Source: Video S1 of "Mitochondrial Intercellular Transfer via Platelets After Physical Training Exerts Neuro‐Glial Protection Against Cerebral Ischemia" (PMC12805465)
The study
The authors use mouse models of chronic cerebral hypoperfusion and acute stroke, plus primary rat brain cell cultures, to test how treadmill exercise, and mitochondria from muscle or platelets, affect neurons and glia.

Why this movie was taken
It belongs to the culture experiments in which labelled mitochondria extracted from skeletal muscle were mixed with cultured cells. The file caption does not name the cell type. The text cites three time-lapse movies, in the order oligodendrocyte lineage cells (OPC), astrocytes, neurons; this is probably the OPC one, but that is unsure. Red: the cells' own mitochondria (TRITC-channel MitoTracker). Green: the added muscle mitochondria (FITC-channel MitoTracker). Grey: transmitted light (phase contrast). Single panel, no clock or scale bar in the frames seen. The methods state a 20× lens and one image every 30 min for 300 min, but the file has about 196 distinct frames, so the real timing is unsure. The first and last frames do not show obviously the same cells.

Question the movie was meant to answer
Where are the added mitochondria relative to the cultured cells, and does this change over time?

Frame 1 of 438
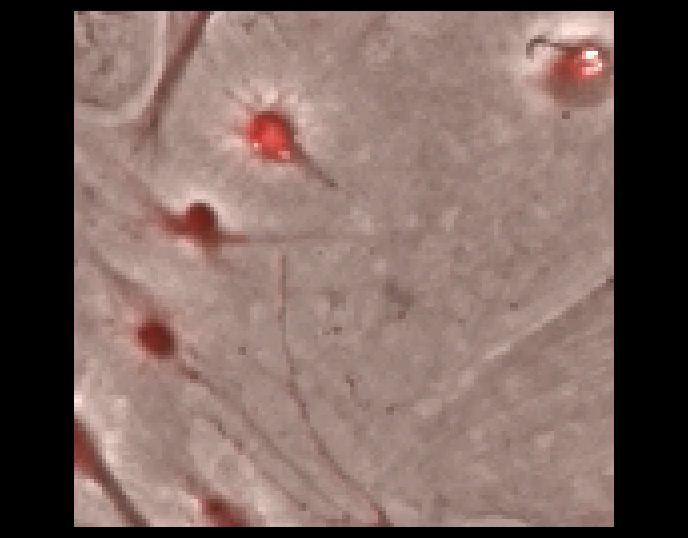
This is a mixed brain cell culture in which small, compact cells extend thin processes over a flat, barely labelled layer, probably astrocyte-like cells. Rounded cell bodies with one or two long, slender processes would suit oligodendrocyte lineage cells, but young neurons can look similar, so shape alone does not settle identity. The cells' own mitochondria carry TRITC MitoTracker, a dye type that usually loads according to membrane potential. They are concentrated in the cell bodies, where the cytoplasm is thickest, and signal continues faintly along the processes. In neural cells generally, motors carry mitochondria along microtubules to supply ATP and buffer calcium far from the nucleus.

The experiment asks whether muscle mitochondria added from outside come to lie near, on or inside these cells. Other cell types can take up free mitochondria by endocytosis or macropinocytosis, but overlap in one projected plane cannot separate uptake from surface sticking, and dye transfer could mimic either.

For now, no FITC signal is evident, so added mitochondria are either absent from this field or too faint to detect. One cell bears short radiating projections and a single stout process, perhaps extending or retracting. Another is round and strongly refractile, probably loosely attached or stressed. The others remain spread and attached by their processes.

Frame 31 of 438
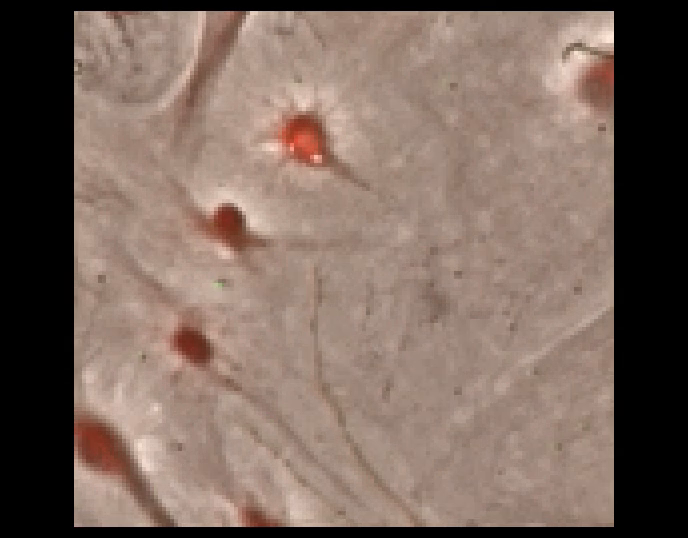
Labelled muscle mitochondria now appear to have reached this field, but nothing yet shows the cells capturing them. A faint FITC haze rises over the whole field at the first change and then slowly weakens, as suspended labelled material would give, although image scaling could do the same. A dense, dark clump, longer than a cell body, lies between two cell bodies partway through the interval and is gone at the next image, so it was suspended, not attached or internalised. Its FITC signal is at most weak, so it may be mainly unlabelled preparation material; isolated mitochondria commonly clump. By the end, a few tiny FITC specks remain, the clearest in the gap between two process-bearing cells, over the flat layer.

The cells themselves hold steady: their TRITC MitoTracker stays concentrated in the cell bodies, and the long processes keep their courses. All cells shift together, so this is field drift, not migration, and it also carries the refractile cell partly out of view. The cell with radiating projections keeps both these and its stout process, giving no clear sign of retraction. Contact with drifting mitochondria at this stage is probably left to chance and settling.

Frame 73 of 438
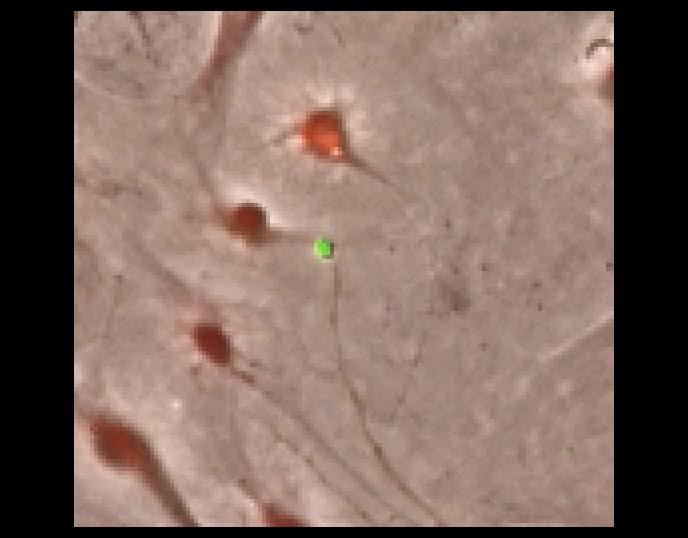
A muscle-derived mitochondrial aggregate has now apparently lodged on the culture, the first lasting contact here. From early in the interval the FITC MitoTracker clump sits by the visible end of a long, thin process, close to a neighbour's process. Unlike the earlier transient clump, it then moves with the cells as the field drifts, with only slight wobble. That suggests a loose tether, probably adhesion to the process, the underlying flat cell or matrix. At nearly half a cell body's width, it must hold many mitochondria, and its compact outline gives no sign of dispersal into cytoplasm, so surface attachment is likelier than uptake.

The cells' own TRITC-labelled mitochondria stay mainly in the cell bodies. The cell with radiating projections becomes more angular, and one projection opposite its stout process now looks longer. This is probably local actin and microtubule remodelling, though slight defocus could contribute; nothing links it to the clump, which does not touch this cell.

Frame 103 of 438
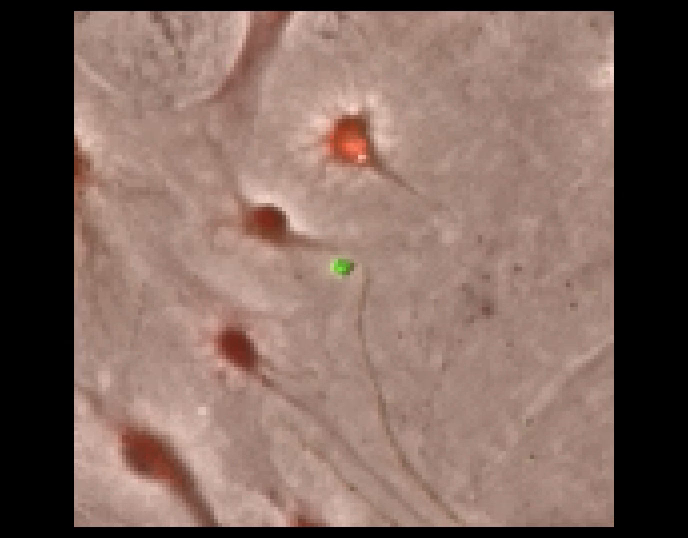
The muscle-derived mitochondrial aggregate has changed its hold on the culture without entering a process-bearing cell. Early in the interval it shifts away from the tip of the long process, opening a small gap, then keeps pace with the drifting cells. This weakens my earlier idea of a tether to that process; adhesion to the underlying flat cell or its matrix is now more likely. The FITC MitoTracker stays compact, with no visible spread into cytoplasm. Its slight dimming could reflect tumbling, focus or bleaching, so it does not show breakdown. Other tiny FITC specks appear only briefly and are probably still suspended.

The cell with radiating projections withdraws the longer one opposite its stout process, while the stout process persists. This looks like exploratory extension and retraction, probably through actin and microtubule turnover, and nothing ties it to the aggregate. The cells' own TRITC-labelled mitochondria remain concentrated in the cell bodies, with no visible redistribution towards the clump.

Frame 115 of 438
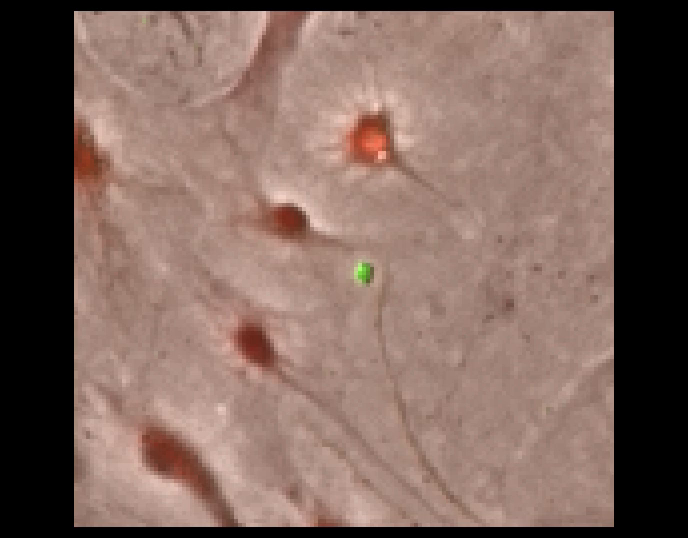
The muscle-derived mitochondrial aggregate stays held on the culture but pivots, and no process-bearing cell takes it in. As the cells drift together, it keeps pace with them while slipping slightly along the gap beside the long process, away from the neighbour's process, and its longer axis turns. A body fixed in place or enclosed in cytoplasm would probably turn less freely, so a few weak contacts with the flat cell surface or matrix fit better. Medium flow or movement of the flat cell beneath could supply the push. Its FITC MitoTracker remains compact, with no spread towards either process.

The lower process-bearing cell seems to lose a short, curved side branch near the base of its main process. This is probably retraction, although such a thin branch could simply leave focus. The main processes persist, and the cells' own TRITC-labelled mitochondria remain concentrated in the cell bodies, showing no response to the aggregate.

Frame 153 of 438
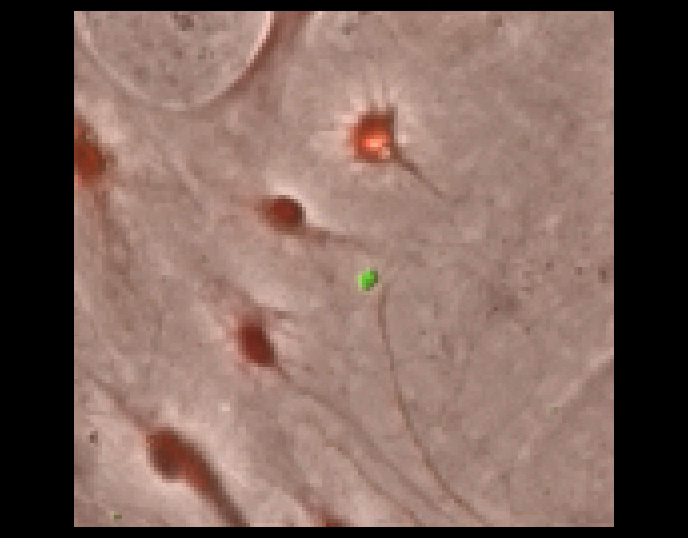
The muscle-derived aggregate turns steadily in one sense, through most of a full turn, while holding its place in the gap beside the long process. A body enclosed in cytoplasm would probably not spin so freely, so a few flexible contacts with the flat cell or its matrix remain the best reading, with medium flow as a possible driver. Its compact FITC signal gives no sign of uptake.

The cell nearest the aggregate becomes more oval, and its body shifts slightly away along its own process, so the distance between the two grows by about a fifth. The lower process-bearing cell shows clearer fine spikes beside its body, probably actin-rich protrusions.

The cell with radiating projections keeps its main process. The shaft darkens and thickens near the body, but its reach hardly changes. The pale patch beyond its tip stays fixed on the flat layer, so it probably belongs to that layer and is not a process ending. The faint distal signal that comes and goes is within what focus can do. Its short projections persist, and its TRITC MitoTracker signal remains in the cell body.

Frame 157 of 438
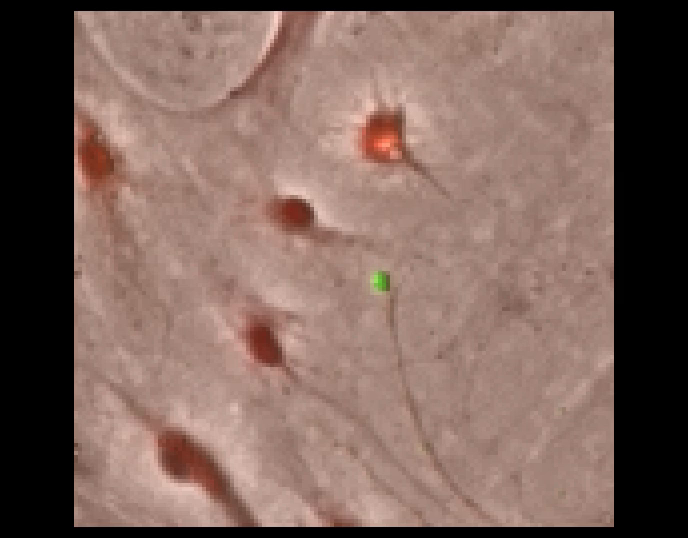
The culture changes little over this short interval: the cells drift together, and the muscle-derived aggregate travels with them, still held outside the process-bearing cells. It turns again and rocks slightly closer to the end of the long process, narrowing the gap, but this is within its earlier wobble. Its FITC MitoTracker stays compact and does not extend along the process, so renewed closeness is not evidence of capture.

One tiny FITC speck over the flat layer, well away from the cell bodies, also keeps pace with the drift. It has therefore probably settled on the flat cell or its matrix, whereas a freely suspended particle would be expected to wander.

The cell with radiating projections keeps its main process at about the same length. One fine projection opposite it looks longer, perhaps a filopodium extending by actin polymerisation, though focus could contribute. The cells' own TRITC-labelled mitochondria remain concentrated in the cell bodies.

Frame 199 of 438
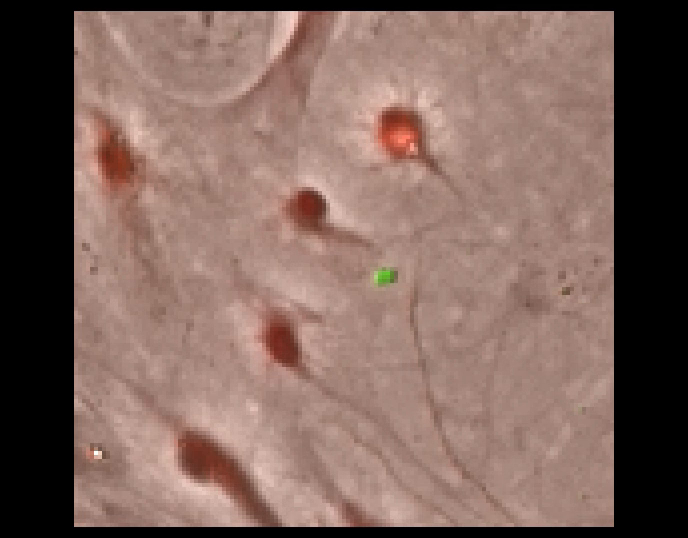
The muscle-derived mitochondrial aggregate is losing its place beside the long process rather than being drawn in. It first moves with the drifting cells, then lags behind them from about the first third of the interval, so the gap to that process steadily widens. Its FITC MitoTracker stays compact as it keeps turning. This slippage strengthens the case for weak, changeable contacts with the flat cell or matrix and argues against a firm tether. By contrast, two tiny FITC specks over the flat layer keep pace with the drift, so they appear better anchored, though on or inside the flat cell cannot be told.

The cell nearest the aggregate is remodelling: its body loses its pointed rear and rounds up, while its process becomes darker and thicker and angles more toward the aggregate, with no clear change in reach. Cytoplasm may be entering the process, but focus could exaggerate this. The aggregate does not visibly touch it, so no link is shown. The cell with radiating projections also loses its longest fine projection, consistent with brief filopodial exploration, while its main process holds steady.

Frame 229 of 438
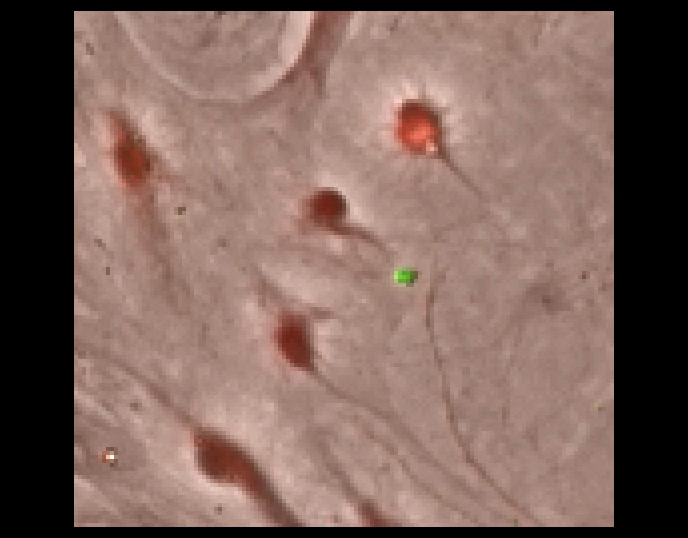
The muscle-derived mitochondrial aggregate remains loosely held rather than continuing to leave, so my earlier reading that it was losing its place now looks too strong. It comes slightly nearer the end of the long process by mid-interval, then the gap partly reopens, while it still travels with the drifting cells. It also keeps turning in the same sense, through between a third and a half of a turn, with no clear swing back. Staying in place while spinning fits a small number of flexible contacts with the flat cell or its matrix, and the compact FITC MitoTracker again shows no entry into a process.

The cell with radiating projections keeps its main process at almost the same reach, so this process is stable here. The cell nearest the aggregate makes its process slimmer, darker and easier to follow, and pale cytoplasm becomes clearer beneath its rounded body, consistent with local reshaping. Its process tip lies close to the aggregate without visible contact, and its TRITC-labelled mitochondria remain in the body, so no response to the aggregate is shown.

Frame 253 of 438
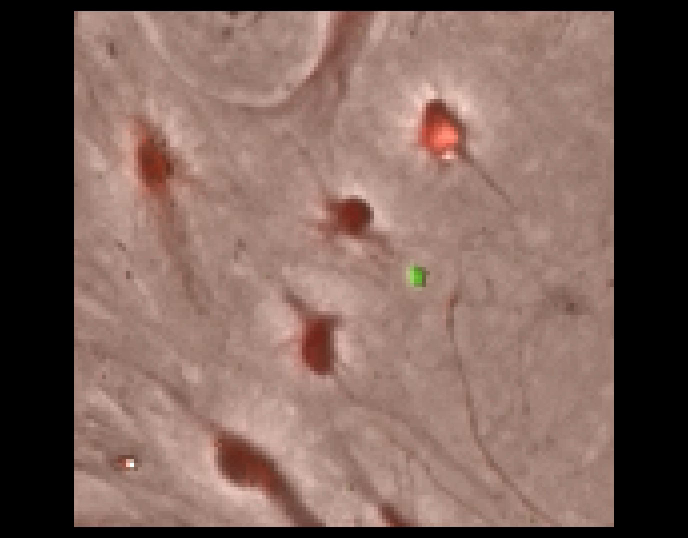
The cell nearest the muscle-derived aggregate is redistributing its protrusions. Its process toward the aggregate loses its thin distal part and becomes short and frayed, while several spikes sharpen on the opposite side of the body, one continuing as a faint, long thread. This could be an early polarity switch, with microtubule support withdrawn on one side and actin-driven protrusion on the other. Focus probably adds to the crispness of the spikes. The lower cell also thickens its upper process and shows a fine spike on its flank, so remodelling is not confined to the aggregate's neighbour.

The aggregate turns on at first, but the turning slows and nearly stops by the end, as it lags the drift and comes about an eighth closer to the retracting cell's body. Loss of free turning suggests that it is held at more points, or by a strand from that cell. No contact is visible, so slippage on the flat layer remains possible. Its FITC MitoTracker stays compact and outside the cell body.

The cell with radiating projections changes shape: its squared body narrows and lengthens, most projections fade, and a small refractile body protrudes beside the base of its main process, perhaps a bleb. The process itself thins and reaches slightly farther.

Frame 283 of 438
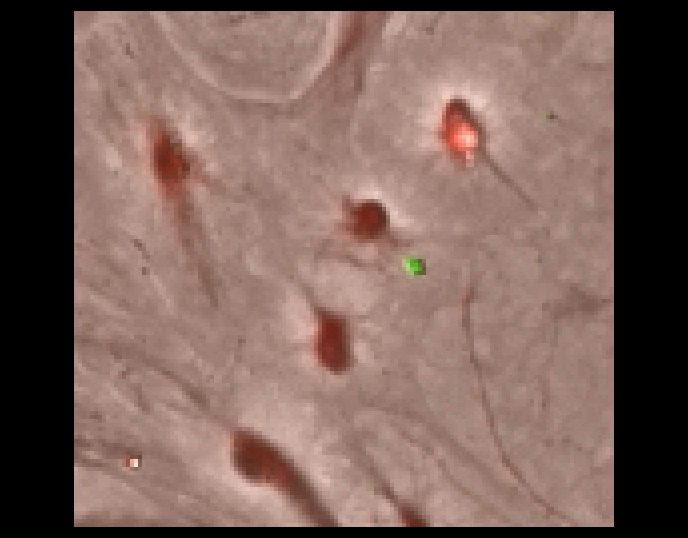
The muscle-derived aggregate is now moving towards the rounded body of its nearest cell, which makes active towing by that cell more plausible, though capture is still not shown. It travels with the drift at first, then in the last part of the interval closes about a quarter of the distance to that body. Its free turning has almost stopped, as a firmer attachment or a strand under tension would explain. The move follows the line of the cell's shortened, frayed process and leaves the long process farther behind. A thin retraction strand pulled in by actomyosin could do this; sliding on the flat layer remains possible. A narrow gap seems to persist, and the compact FITC MitoTracker is still outside the body.

The same cell's opposite spikes last as stubs through most of the interval and shorten only near the end, while their long thread becomes hard to follow, so the polarity switch I suggested is not clearly sustained. The lower cell loses its shoulder and thins its upper process, smoothing toward an oval. Its lower process becomes hard to follow near the body, through thinning or defocus.

The cell with radiating projections stays narrow and elongated, and its main process reaches its greatest visible length around mid-interval. Such varied changes suggest ordinary remodelling, partly exaggerated by focus.

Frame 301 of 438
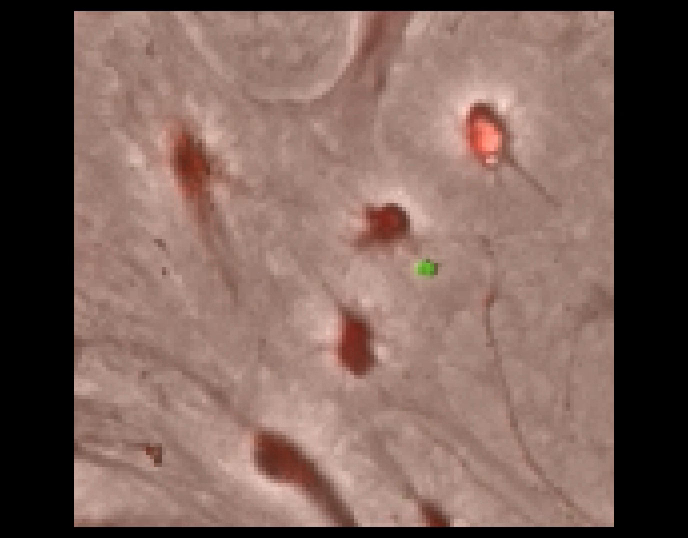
The muscle-derived aggregate edges closer to the body of its nearest cell, but nothing shows active towing. Early on it stays almost in place while the cells and long process drift past, then travels with them again, so only about a tenth of the gap closes. A brief slip on the flat layer explains this as well as a pull does, and I would now give towing less weight. The cell's process toward the aggregate becomes paler and thinner with no visible contact, and the FITC MitoTracker stays compact outside the body.

That cell instead builds up its side away from the aggregate: a spike there sharpens, then shortens, while the lower flank thickens into a blunt, TRITC-positive lobe. Cytoplasm, probably with mitochondria, seems to be filling this protrusion. The lower cell regrows fine flank spikes and a tapered shoulder, again suggesting reversible actin-based exploration, with focus perhaps contributing.

A tiny FITC speck near the brightest cell disappears early, so it either detached or left focus.

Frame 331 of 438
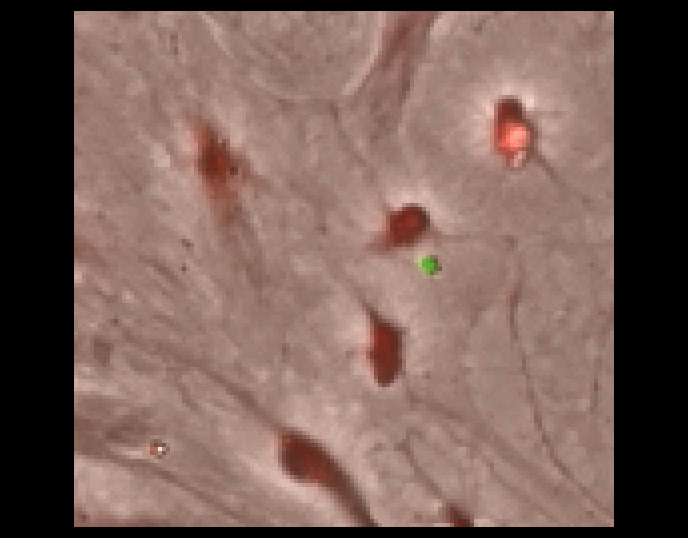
The muscle-derived aggregate comes closer to its nearest cell without being visibly captured. It first slips sideways against the drift, beneath that cell, then near the end lags again while the cells move on, shortening the centre-to-centre distance by about a quarter. Midway, a pale strand spans much of the gap, so a thin process may touch it and towing regains some plausibility. The early sideways slip, however, is not a direct pull and still suits weak contacts with the flat layer. The FITC MitoTracker remains compact outside the body.

That cell loses the spikes on its far side and rounds into a smooth oval, while a thin thread becomes traceable away from the aggregate. The lower cell lengthens and tapers into a thicker upper process, its body shifting away slightly beyond the shared drift. This is probably cytoskeletal remodelling with slight body translocation.

The brightest cell's main process, clear until mid-interval, then fades abruptly near its body while a faint segment farther out persists. Loss of the base before the tip suggests thinning or defocus rather than retraction. TRITC-labelled mitochondria stay in the cell bodies, showing no redistribution towards the aggregate.

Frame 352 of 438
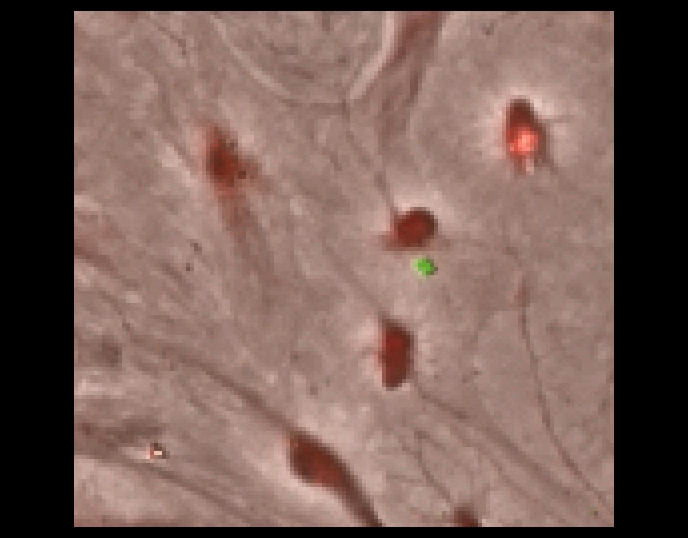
The muscle-derived aggregate slides under its nearest cell rather than being drawn straight in. It makes one quick slip against the drift early on, then largely travels with the cells again. Most of this movement runs along the cell's lower margin, so the centre-to-centre distance falls by only about an eighth and a narrow gap remains. A brief release and re-adhesion on the flat layer explains this better than a steady pull, although a thin strand cannot be excluded. The aggregate keeps a fixed orientation throughout, unlike its earlier free turning, so it is probably held at more than one point. The FITC MitoTracker stays compact and outside the TRITC-positive body.

The same cell rearranges its protrusions: its blunt side lobe shortens, while the thread on the side away from the aggregate becomes darker and joins the body more clearly. Cytoplasm may be moving into that process, but better focus could also reveal it. The lower cell's taper shortens again, so its earlier elongation was not sustained. The brightest cell's process stays faint near its body, through thinning or defocus. Neither change is visibly linked to the aggregate.

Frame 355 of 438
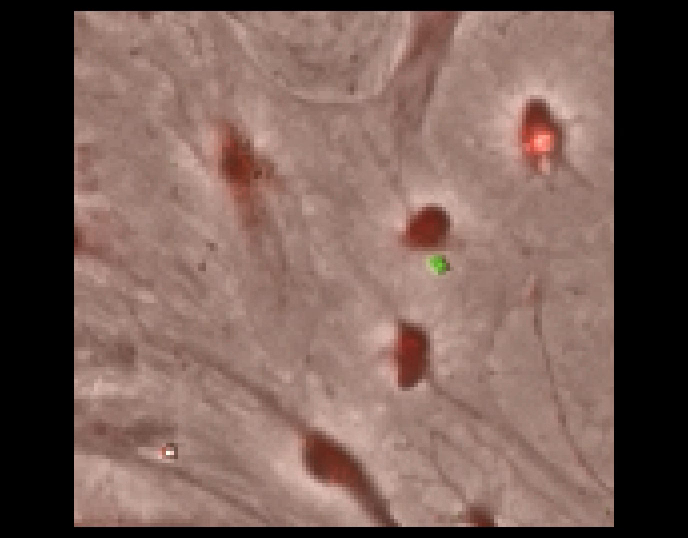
The nearest cell seems to withdraw or thin the thread on the side away from the muscle-derived aggregate: the dark join at its body fades, its side lobe shortens, and the body becomes a little plumper. Cytoplasm may be returning to the body, so my suggestion that it was filling this thread now looks weak, or focus explains both changes. Meanwhile the pale-edged flat cell beyond it loses the pointed corner where the thread seemed to meet its margin, and the edge becomes a smooth curve. Release of a small adhesion under tension could do this, but the flat cell's own edge movement could too.

The aggregate and this cell travel together, keeping the same narrow gap, with no sign of further approach or of FITC MitoTracker spreading into the cell. The brightest cell's process can again be traced from near its body, so its earlier fading was probably mainly defocus. TRITC-labelled mitochondria stay in the cell bodies.

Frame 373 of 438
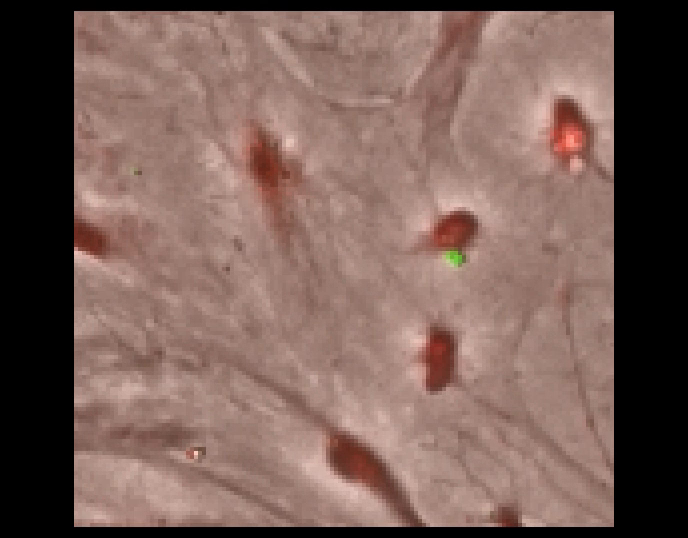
The muscle-derived aggregate has reached the margin of its nearest cell: the narrow gap closes in two quick steps, and by the end the two edges meet, with centre-to-centre distance down by roughly a quarter. This movement is more directly toward the body than the earlier sideways slips, and the aggregate does not turn as it moves, so pull by a thin strand or attachment to the cell's edge regains plausibility. However, the cell's lower flank also changes shape, drawing out into a pointed projection beside the aggregate, and sliding on the flat layer still fits. The FITC MitoTracker stays compact and mostly outside the TRITC-positive body, so this shows apposition, not uptake; one could also lie above the other.

Tiny FITC specks appear beside the long process and over the flat layer, then vanish within a few frames, so they are probably suspended or passing through focus. The pale-edged flat cell regains a pointed corner, so the adhesion release I suggested was not lasting, if it happened.

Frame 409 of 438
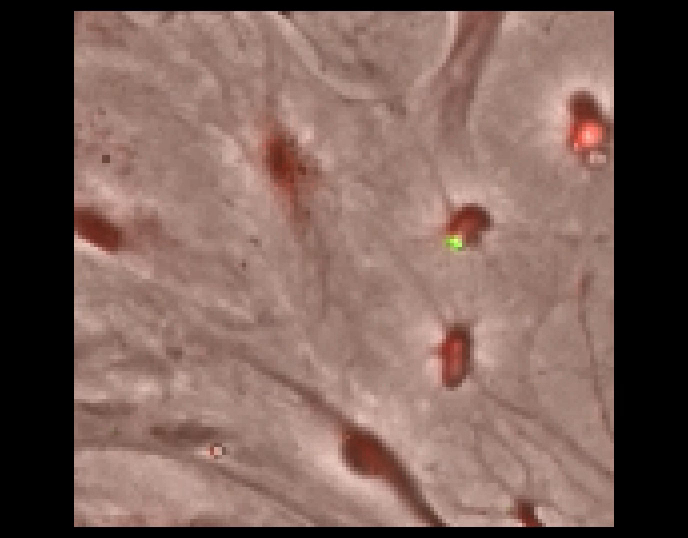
The muscle-derived aggregate now overlaps the lower edge of its nearest cell, the closest association so far, but uptake remains unproven. It slides inward gradually and sideways along the margin, ending where the cell's pointed projection had been. That projection shortens early, so its retraction could have drawn attached material toward the body; adhesion to the cell's surface would also fit. The cell then appears slightly notched around the aggregate, with a short lobe beside it. This could be membrane ruffling or early engulfment, but also simply one body lying over another.

The FITC MitoTracker occupies a smaller area with pale, bright spots late on, probably because the clump tilts, lifts out of focus or overlaps the cell, and it shows no spread through the cytoplasm.

The lower cell's body becomes paler and more refractile in its core, although no aggregate touches it. It may be rounding up, or focus may be shifting across the field; either would also help to brighten the clump. A thin process becomes traceable to its upper pole, through growth or better focus, and it keeps its flank spike. TRITC-labelled mitochondria stay in the cell bodies, giving no sign of redistribution towards the aggregate.

